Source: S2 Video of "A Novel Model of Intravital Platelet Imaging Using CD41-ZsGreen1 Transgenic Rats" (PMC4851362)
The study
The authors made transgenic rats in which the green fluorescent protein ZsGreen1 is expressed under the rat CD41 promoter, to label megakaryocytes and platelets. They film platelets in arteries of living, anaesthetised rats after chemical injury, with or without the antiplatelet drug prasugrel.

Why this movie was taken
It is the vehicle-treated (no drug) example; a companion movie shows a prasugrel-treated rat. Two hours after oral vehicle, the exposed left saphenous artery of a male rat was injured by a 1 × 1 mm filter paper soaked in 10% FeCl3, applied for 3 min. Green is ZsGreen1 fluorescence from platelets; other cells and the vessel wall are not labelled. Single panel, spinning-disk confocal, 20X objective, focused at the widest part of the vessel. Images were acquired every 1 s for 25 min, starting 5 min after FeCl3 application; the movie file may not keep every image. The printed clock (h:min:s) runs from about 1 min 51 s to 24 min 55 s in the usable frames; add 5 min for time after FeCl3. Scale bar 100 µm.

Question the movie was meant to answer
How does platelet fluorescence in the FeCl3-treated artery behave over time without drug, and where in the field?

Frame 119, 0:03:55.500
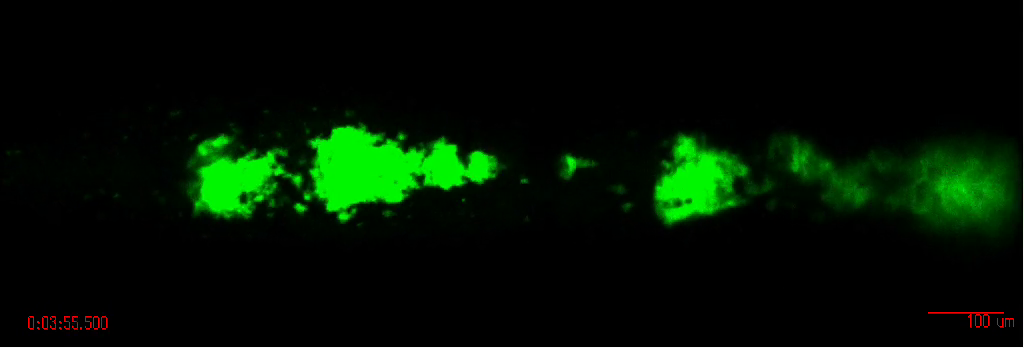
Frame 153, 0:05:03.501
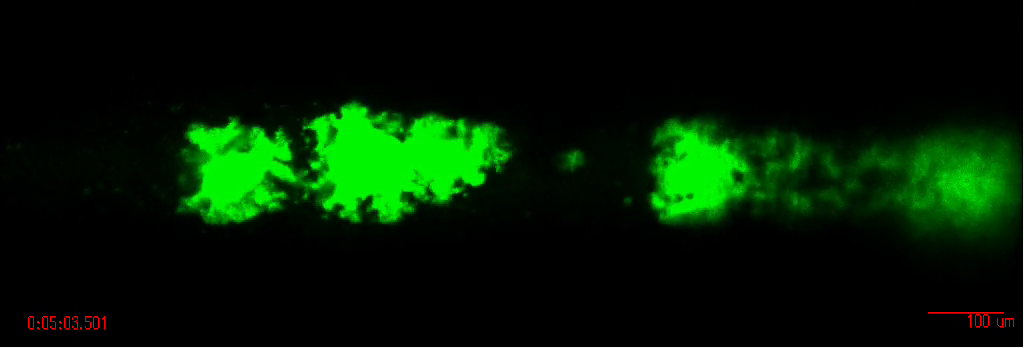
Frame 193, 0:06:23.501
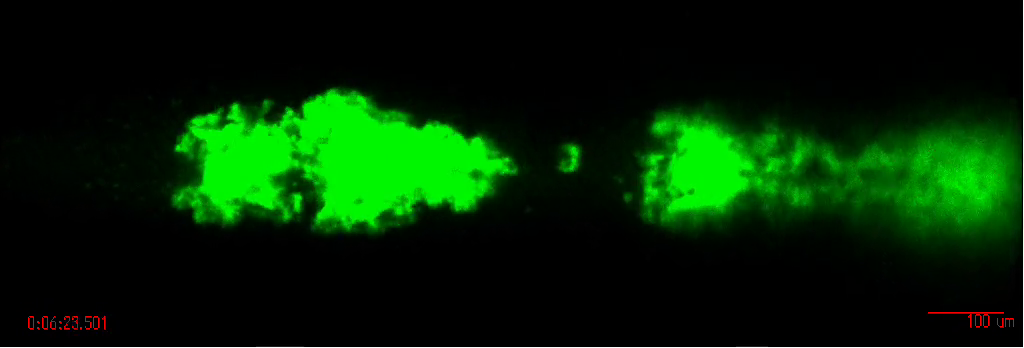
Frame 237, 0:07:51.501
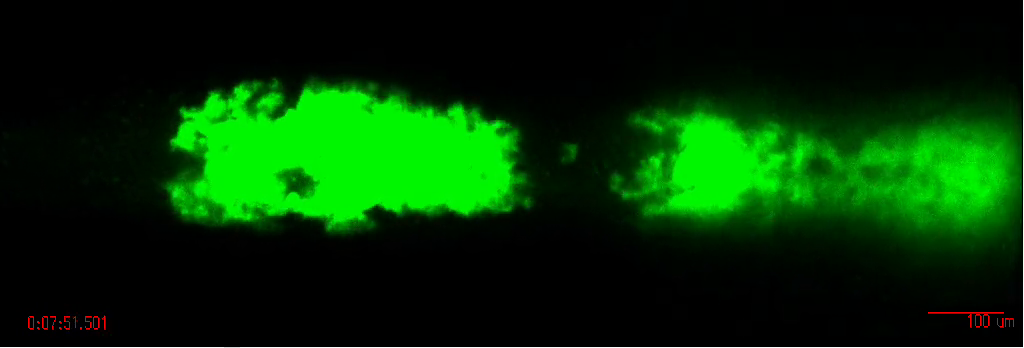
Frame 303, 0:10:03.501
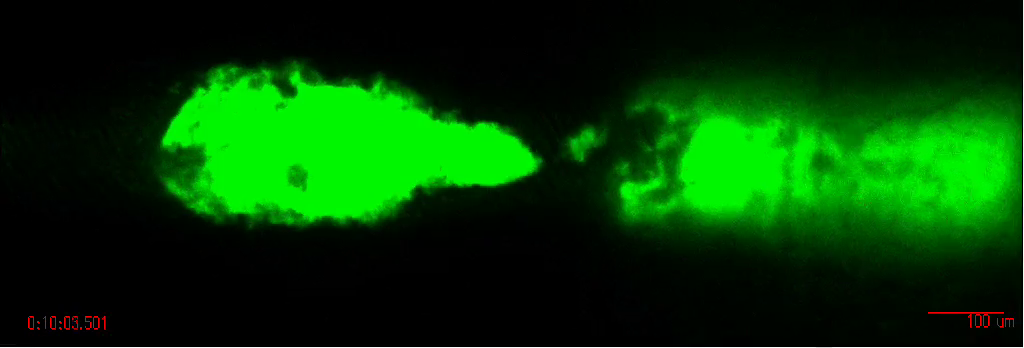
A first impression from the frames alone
The gap site acts like a fill-and-release oscillator, possibly with a critical detachment size. Seen: platelets repeatedly build up and are lost at nearly the same place. The notes log losses near 4:39, 6:15, 10:11, 13:35, 15:47 and later, at irregular intervals of roughly one to a few minutes. The first three cluster losses happened at similar sizes, about 50–75 µm. Established: drag on an attached aggregate rises with its size and with local shear. Inference: the cluster may grow until drag exceeds the strength of a fixed anchor, shed most of its mass, and regrow from the remnant. Later events include bridges to the thrombi, so they may not follow the same rule.

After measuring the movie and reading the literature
Clump regrows and breaks off at one spot
Between two large clots in one injured rat artery, a small platelet clump was almost wholly lost within seconds four times and grew back at nearly the same place each time, but the sizes at loss differed several-fold, with no sign of a fixed breaking size or a regular rhythm.

What could not be tested comes first: the movie gives no flow, no depth and, as decoded, one image per 4 s, so neither drag nor a departing embolus can be shown.

What is seen is clear. In the gap between two large platelet thrombi a small cluster builds up over roughly a minute and is then lost. Of 14 drops greater than 30%, 4 were near-total within one or two images (3:28, 4:43, 8:56 and 10:15), and after 4 of 4 the cluster regrew to more than half its former area within 2 min. One of the four was a strand joined to the left thrombus. A fifth, at 6:20, took 75% and was not followed by such regrowth. The remaining nine were partial. The neighbouring thrombus stays sharp and still at all 14 drops, and no halo is left at 4:43. The same detector finds nothing in thrombus cores or empty field, but finds 5 drops at the left thrombus tip, so shedding is not unique to the gap. Signal returns within about 28 µm, with a crescent remnant late on.

The stronger claims are not supported. The three listed losses were at 3,405, 2,457 and 1,118 µm², and another came at 480 µm². Size varies less than waiting time at two thresholds and more at a third, but its spread is never tighter than at random times; a single p=0.04 for mean size (n=7) is uncorrected. Hazard does not rise consistently with size. There is no convincing rhythm. The listed 13:35 and 15:47 events involve bridges. A threshold that shifts with shear remains untested.

In the prasugrel movie, 6 of 10 detected sites show 11-14 drops each, mostly independent of one another (mean correlation 0.06 for six sites), but only 1 of 79 drops was near-total, and their statistics match random surrogates. So fluctuation at fixed sites recurs, while abrupt full release hardly does. The uninjured movie is no test.

The source paper says that in some rats thrombi repeatedly detached and re-formed; Figs 5 and 6 show the end state and group means. Folts cyclic flow reductions are the classic form of the same process; P2Y12 blockade with more embolization and drag-driven repeated embolization in a model are also published.

Verdict: real fill-and-release at one site in one rat, of a known kind. Critical size and oscillator are not supported.

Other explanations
1. Critical detachment size with constant anchor strength (about 7%). For: the two largest isolated losses are 3,400 and 2,460 µm²; at one of three thresholds mean size at loss exceeds random times (p=0.04, n=7, uncorrected); CV size < CV wait at two thresholds. Against: near-total losses also at 480 and 1,120 µm²; spread no tighter than random times at any threshold; no consistent rise of hazard. A threshold that moves with local shear needs flow data: untested, not excluded.
2. True oscillator (<5%). For: weak autocorrelation peak at 1.27 min (0.14) at one threshold; peaks in 3 of 7 S3 sites. Against: none at the other threshold; S3 peak sizes and spacings match phase-randomised surrogates at 6 of 6 sites (p 0.16-0.81).
3. Movement out of the focal plane (about 3% for near-total losses; perhaps 20% as a contributor to gradual late changes). Against: no halo at 4:43, sharpness change <=2.3% and shift <=1.2 px at 14 of 14 drops. No z-stack exists to close it.
4. Knock-off by a passing embolus or flow surge (about 20% as trigger of some losses). For: at 4:43 material at the right leading edge also fell (1,080 to 523 µm²), and the left tip itself sheds (5 drops). Against: the left tip grew at 4:43; tip and gap changes correlate weakly (rho 0.12, p=0.02).
5. Dispersal or lysis in place (<5% for abrupt losses; possible for slow fading at 6.5-8 min and after 21 min).

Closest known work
Nearest: PMC4851362 (opened): same experiment; reports repeated detachment and re-formation in some rats; gives no site, sizes or timing.
PMC3096575 (opened): Folts model, stenosed dog coronary artery; platelet thrombi periodically form and embolize distally, read as cyclic flow reductions. Same fill-and-release; differs in species, scale and readout.
PMC13375435 (opened): case report summarising Folts; growth, spontaneous embolization, recurrence every few minutes. Same idea; flow-based.
PMC2853564 (opened): mouse plaque rupture; P2Y12 blockers gave smaller thrombi and more emboli. Relevant to the prasugrel movie; no repeated cycles at one site in the passages read.
PMC10275038 (opened): model in which drag breaks GPIb-VWF bonds and repeated embolization prevents occlusion; theoretical, no fixed critical size in passages read.
Left as new: only the numbers for one site in one rat (4 near-total losses, 480-3,400 µm²).

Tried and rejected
Critical size: size at loss versus random times and hazard by size quartile, three thresholds; not supported consistently. Regular period: autocorrelation and phase-randomised surrogates; not supported. Focus or motion: 14 of 14 drops checked, halo at 4:43. Control boxes with the same detector: no drops in solid thrombus core or empty field, but 5 at the left tip, so shedding is not unique to the gap. Repeated frames: none. Gap width as the rule: losses at widths from 229 to 32 µm, too few events to fit. Red-cell-derived FeCl3 bodies as ring cores: searches found no paper to test this. Could not be run: 1 s sampling, flow, z, embolus tracking. Limits: saturated green, thresholds chosen by me; the detector counts 14 or 12 drops depending on how near events are merged, with 4 near-total in both.

